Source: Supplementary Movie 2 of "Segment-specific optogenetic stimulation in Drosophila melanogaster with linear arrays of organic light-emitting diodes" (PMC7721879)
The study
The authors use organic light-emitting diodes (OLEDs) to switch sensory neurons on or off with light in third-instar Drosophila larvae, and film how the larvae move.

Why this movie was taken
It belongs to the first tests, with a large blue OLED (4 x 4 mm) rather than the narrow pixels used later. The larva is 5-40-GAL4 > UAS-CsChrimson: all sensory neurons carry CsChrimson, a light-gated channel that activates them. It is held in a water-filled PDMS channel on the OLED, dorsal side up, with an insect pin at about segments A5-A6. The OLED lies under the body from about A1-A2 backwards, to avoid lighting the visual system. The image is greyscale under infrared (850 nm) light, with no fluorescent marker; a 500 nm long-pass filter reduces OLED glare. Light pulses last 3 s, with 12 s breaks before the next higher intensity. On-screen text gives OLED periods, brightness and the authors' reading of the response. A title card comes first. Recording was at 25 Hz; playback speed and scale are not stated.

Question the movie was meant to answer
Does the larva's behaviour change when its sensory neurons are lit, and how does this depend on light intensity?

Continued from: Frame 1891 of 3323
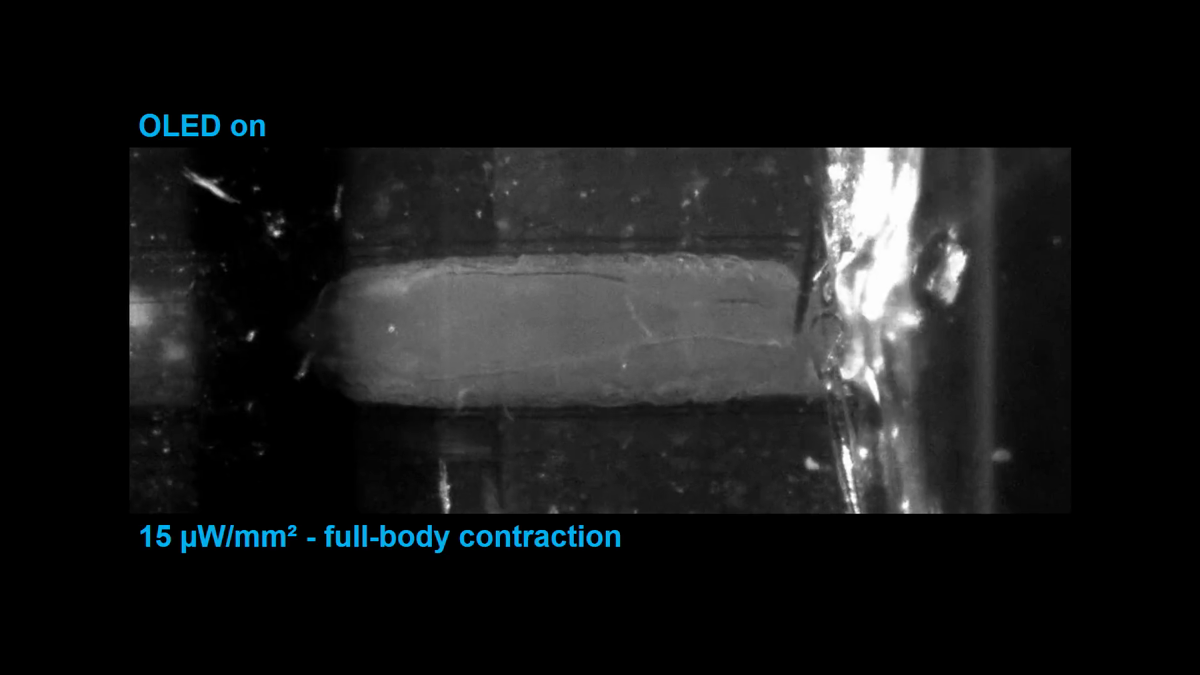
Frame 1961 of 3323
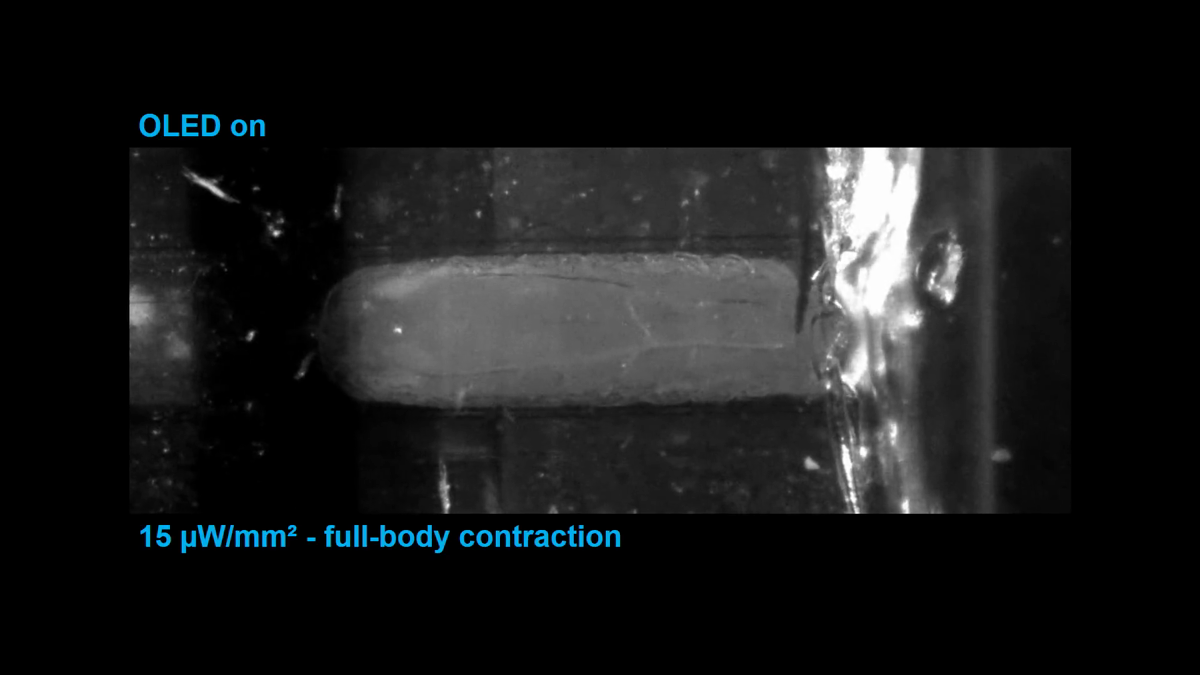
The larva holds its two-ended contraction throughout this interval and tightens it slightly, with no sign of release while the light stays on. The remaining head tissue is drawn in slowly, so the faint taper at the front becomes a smooth, rounded end, and a spot on the anterior cuticle creeps a little tailward. The tail stays collapsed by the pin; only the meniscus around it changes a little toward the end, perhaps because the tail is still shortening slightly. No contraction wave or head reach interrupts the hold.

The response therefore has a fast phase and a slow one. The fast phase is probably the cord's first burst of motor drive as CsChrimson opens in the sensory neurons. The slow phase fits sustained drive, with the last shortening working against internal pressure and stiff cuticle. As at 9 µW/mm², adaptation is not evident over nearly 3 s. Even so, the head ends less infolded than in that pulse.

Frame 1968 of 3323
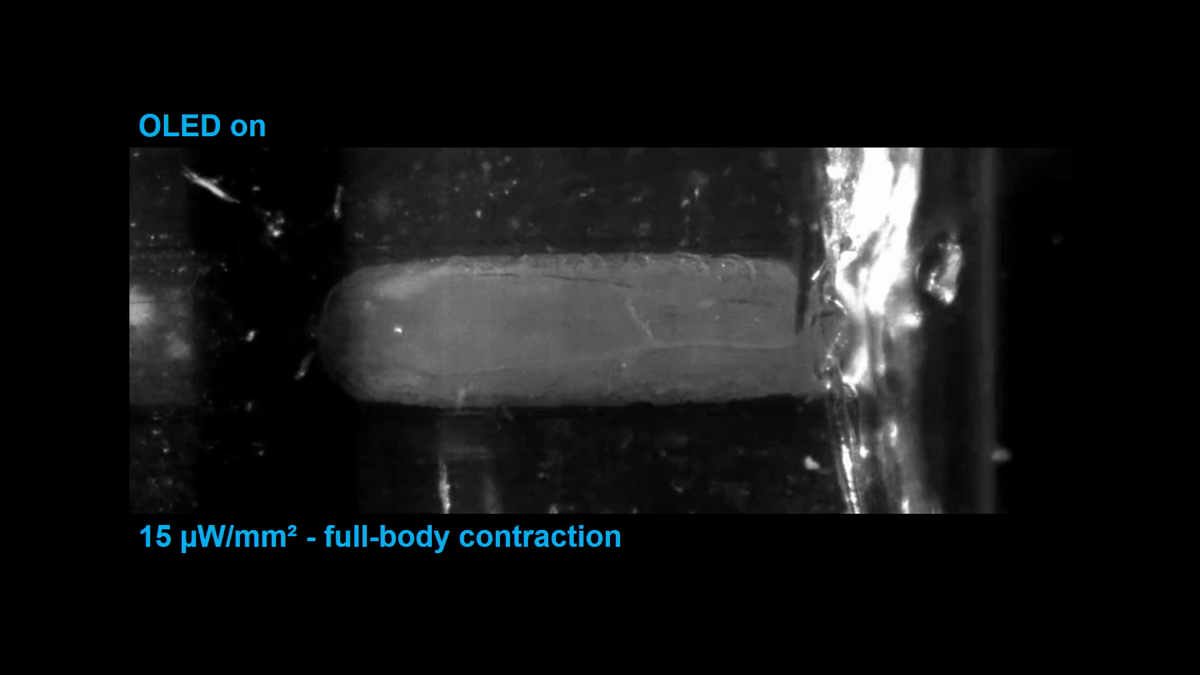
The larva keeps its two-ended contraction, with the head still tucked into a rounded front and the tail still drawn in at the pin, but the light driving it has ended. The haze over the chamber drops within these seven frames while the body keeps its shape, because OLED glare leaking through the filter disappears before the on-screen label does.

CsChrimson is therefore probably closing and the sensory neurons losing their drive, without visible relaxation yet. At most about 0.2 s has passed, so residual muscle tension alone could hold this posture; lasting activity in the cord needs the longer delays seen after earlier pulses.

The glare marks light timing better than the label. In this pulse both its start and its end came a few frames before the text, so response times should be measured from the glare. The tail pull before this pulse still came earlier than the glare and belongs to the interrupted stride.

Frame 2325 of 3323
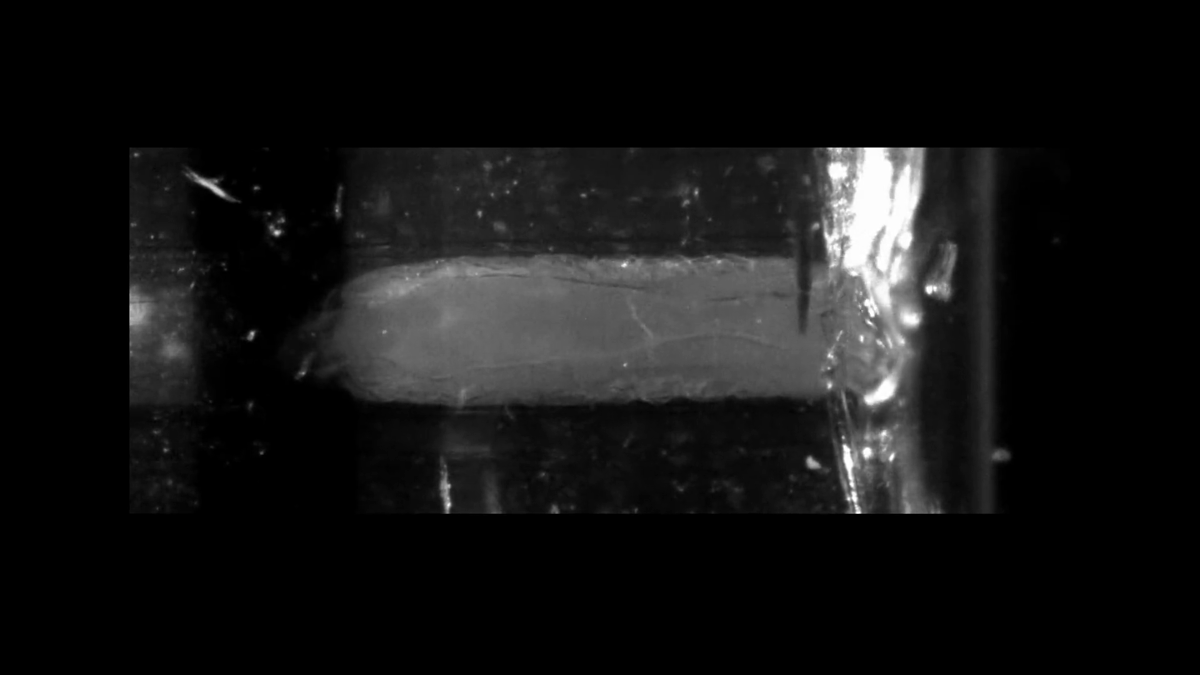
The larva releases its contraction in two steps, with a long hold between them. Within about 2 s the tail partly refills beyond the pin, probably as the strongest motor drive fades after CsChrimson closes. Both ends and the trunk then barely change for several seconds. A small head tip shows only after about 9 s. It grows into a narrow, sideways-bent head, and the tail swells further only after the head has begun to emerge. Near the end the posterior trunk begins to shorten slowly headward, but no wave crosses to the front.

This hold is too long for residual muscle tension alone, which I had allowed for just after the light. The cord probably keeps some tonic drive going or suppresses crawling, although fatigue and input from the pin remain possible. Head emergence may also need renewed activity: trunk muscles squeezing haemolymph forward, not just relaxation, would fit the front narrowing as the head extends. Recovery is partial. The head is out, but the tail is less full than before the pulse and regular crawling has not returned.

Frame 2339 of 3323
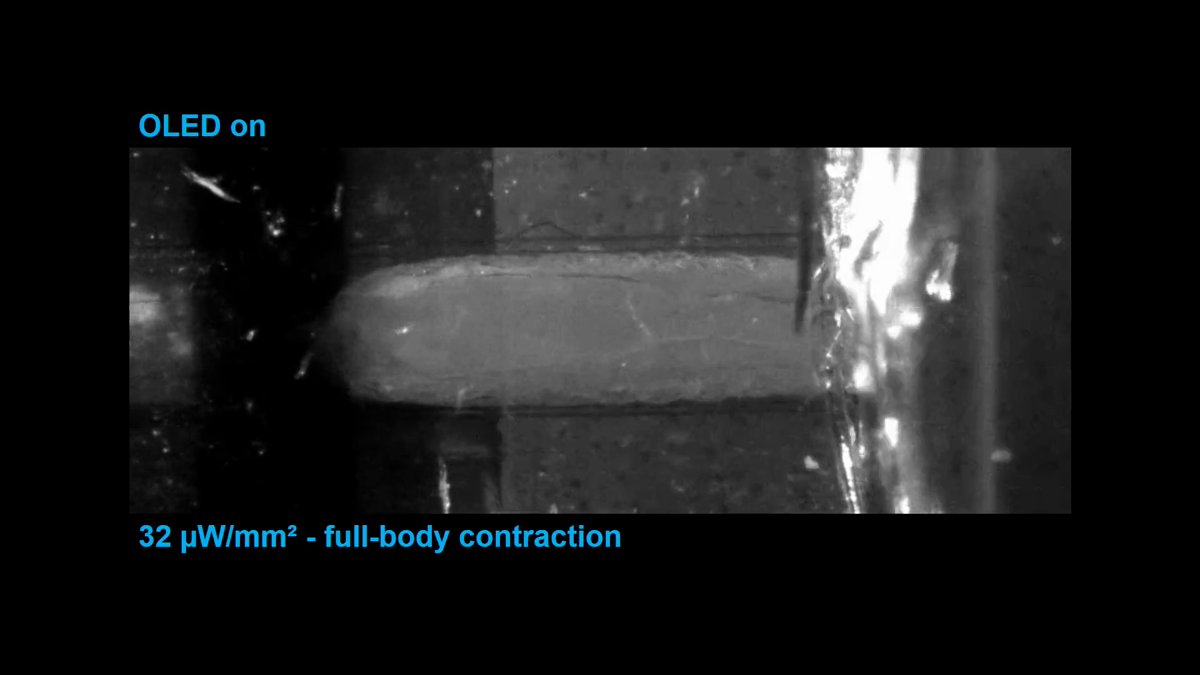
The larva contracts again from both ends at 32 µW/mm², but the head leads the tail. The body is unchanged when the label appears; within the next seven frames OLED glare brightens the chamber and the narrow head partly withdraws while the tail still bulges past the pin. Five frames later the head is tucked into a rounded front and the tail has collapsed. Head withdrawal therefore begins within about 0.2 s of light and both ends are short within about 0.4 s. The slow posterior shortening that had just begun, possibly the start of a crawling wave, goes no further.

The glare's front edge lies well behind the head, so the first part to move is outside the directly lit zone. CsChrimson-driven abdominal input probably reaches anterior motor neurons through the cord, although scattered light could excite sensory neurons further forward.

The tail collapsed about as quickly at weaker intensities, so within this timing brightness has not visibly changed the delay. A head lead of a few frames could depend on starting posture or tail load rather than on a fixed recruitment order.

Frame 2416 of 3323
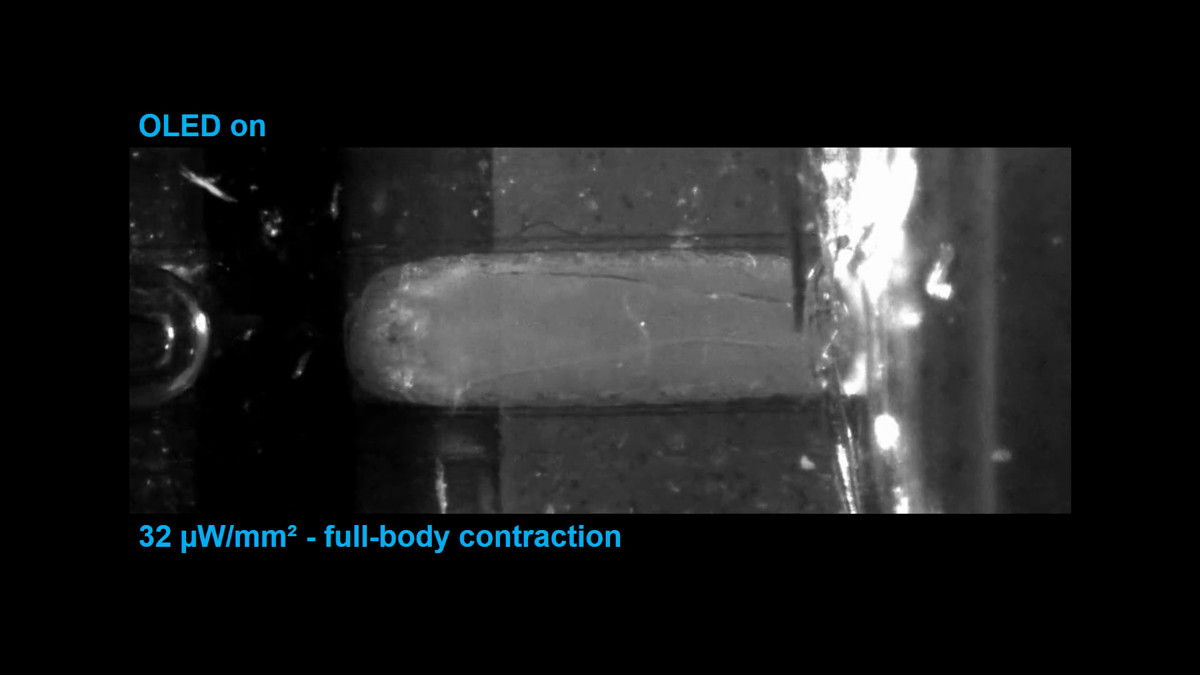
The larva keeps its whole-body contraction while the front segments slowly pull in further. By frame 2352, about 0.4 s on, the remaining taper at the front has become a rounded end. Over the next one to two seconds a dark centre ringed by bright, puckered cuticle appears there, probably the retracted head and its infolded body wall. The front edge creeps slightly tailward, while the tail and pin barely move. No wave or head reach interrupts this, and the glare persists to the current frame, so all of the infolding happens under light.

Sustained sensory firing through CsChrimson probably keeps motor neurons active, with anterior muscles still gathering cuticle after trunk shortening has reached its limit. The air-water boundary ahead also advances, mostly after the fast withdrawal and then slowing, perhaps because the stout body draws the water column back like a piston, though a drifting bubble is possible.

The head ends more visibly infolded than at 15 µW/mm². One trial cannot make that a dose effect.

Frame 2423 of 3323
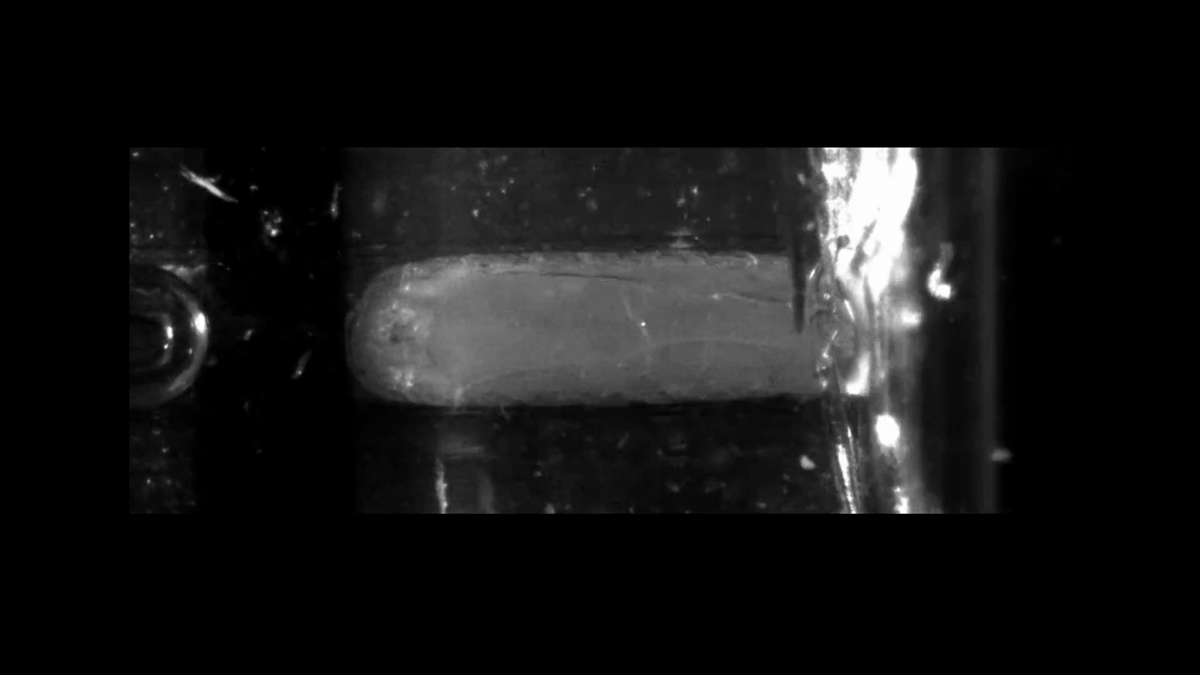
The larva has just lost its light but stays contracted, so release lags the end of stimulation. OLED glare and the label vanish together. The head is still tucked into its puckered, rounded front up to seven frames later, about 0.2 s.

CsChrimson is probably closing and the sensory neurons losing their drive, but residual muscle tension and ongoing motor output could both hold this posture for so short a time. A spot on the back and the front edge have shifted very slightly tailward, and the tissue or water film just behind the pin looks a little fuller. This may be the tail beginning to refill, the first step of recovery after 15 µW/mm², or small uneven relaxation along the trunk; it is too small to be sure.

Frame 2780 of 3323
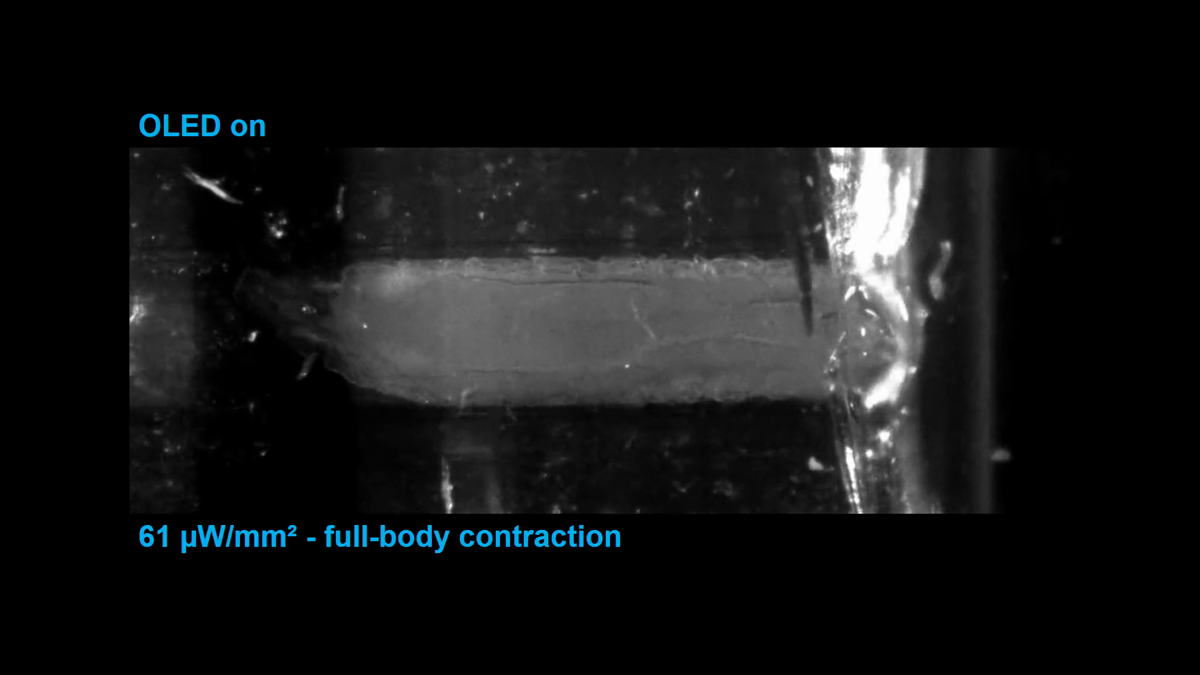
The larva recovers from the 32 µW/mm² contraction and resumes forward crawling. The tail partly refills within about 2 s, while the head stays infolded. Over the next four seconds the puckered front smooths and becomes conical, and a narrow head is out by about 8 s. Brighter light has therefore not visibly prolonged the hold compared with 15 µW/mm². Lasting output from the cord probably sets this pace more than the light dose.

At about 8 s wrinkling appears near the pin and travels to the head over some 3 s. The tail swells far past the pin behind this wave; then the head reaches out and, shortly afterwards, the tail draws partly back. This repeats the order of head and tail movement in the larva's original crawling, so the opposition of the two ends is part of a stride rather than a separate local act. A further stride is probably starting now.

The air-water boundary ahead of the larva retreats as the body relaxes, strengthening the piston explanation over a drifting bubble. The 61 µW/mm² label is on, but there is no glare or two-ended contraction yet, so this posture is still the dark baseline.

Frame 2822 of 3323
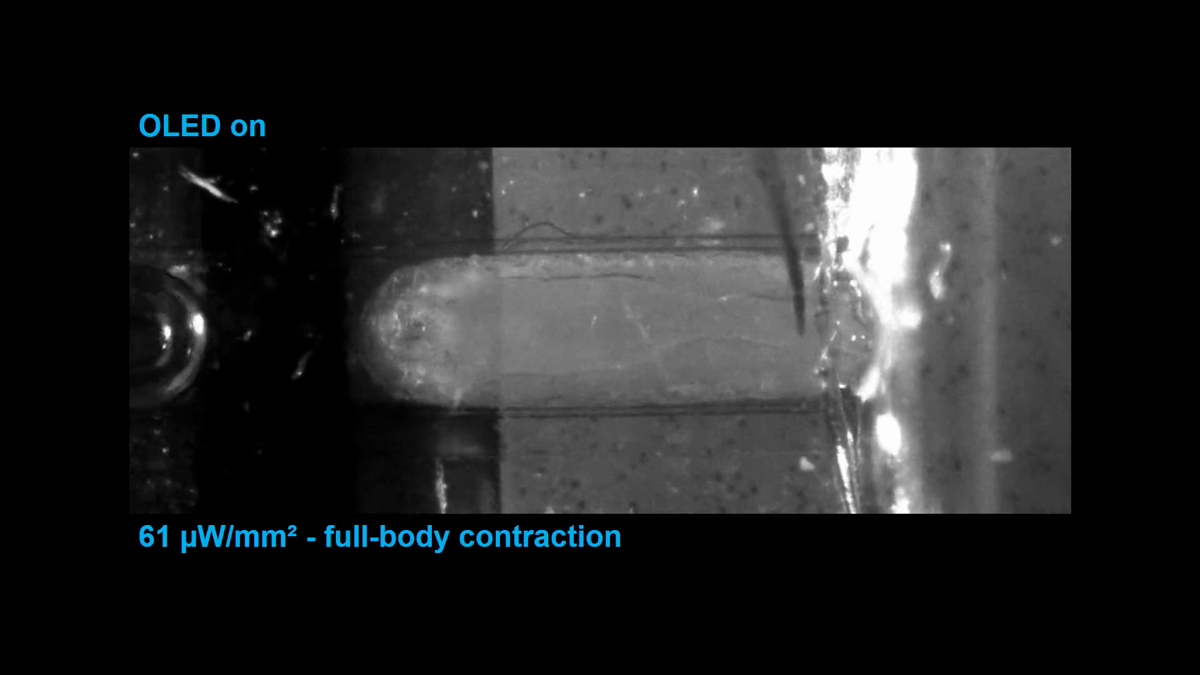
The larva contracts from both ends at 61 µW/mm², interrupting the stride it was starting, but this time only the front holds; the tail refills while the light stays on. OLED glare shows that light began by frame 2787, when the head was already withdrawing and the tail shortening. By frame 2794 the head is tucked in and the tail has collapsed to the pin, within about 0.5 s of light. From about 1 s into the light the puckered front moves further tailward, while the tail swells past the pin, tilting it.

Mid-trunk marks barely shift, so the larva is not simply sliding backwards. Anterior muscles probably keep tightening and force haemolymph into posterior segments whose tone has dropped. Adaptation or depolarisation block in strongly lit sensory neurons, or a change in the cord's output, could explain that drop; these views cannot separate them.

The two-ended hold without clear adaptation seen at lower intensities therefore does not extend to this pulse. The air-water boundary again advances as the front retracts, supporting the piston explanation.

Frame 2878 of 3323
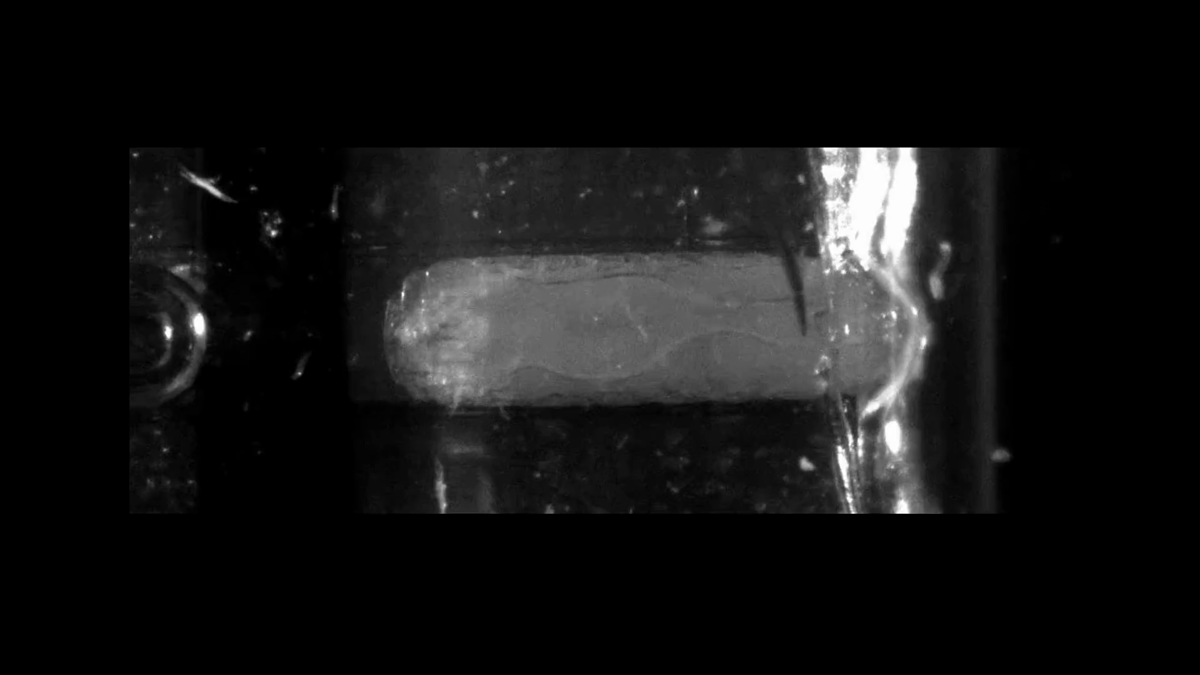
The larva keeps its head infolded and tightens its front further while its tail keeps refilling, so the split between the ends continues up to the end of the 61 µW/mm² pulse. The front edge creeps tailward, more slowly as it goes, and the tail pushes further beyond the pin while OLED glare persists. Its refilling therefore began before CsChrimson lost its light, unlike the recovery after weaker pulses.

Mid-trunk marks stay nearly still, while the long paired lines along the back, probably the dorsal tracheal trunks, become wavier, as if the shortened body leaves them too long; clearer contrast without glare exaggerates this. Anterior muscles are probably still driven, pushing haemolymph into a less resistant tail.

The air-water boundary first advances, then retreats while the front is still pulling in, so my simple piston explanation is incomplete; water may leak past the larva.

Glare outlasts the label this time and has gone by the current frame, with no release of the head.

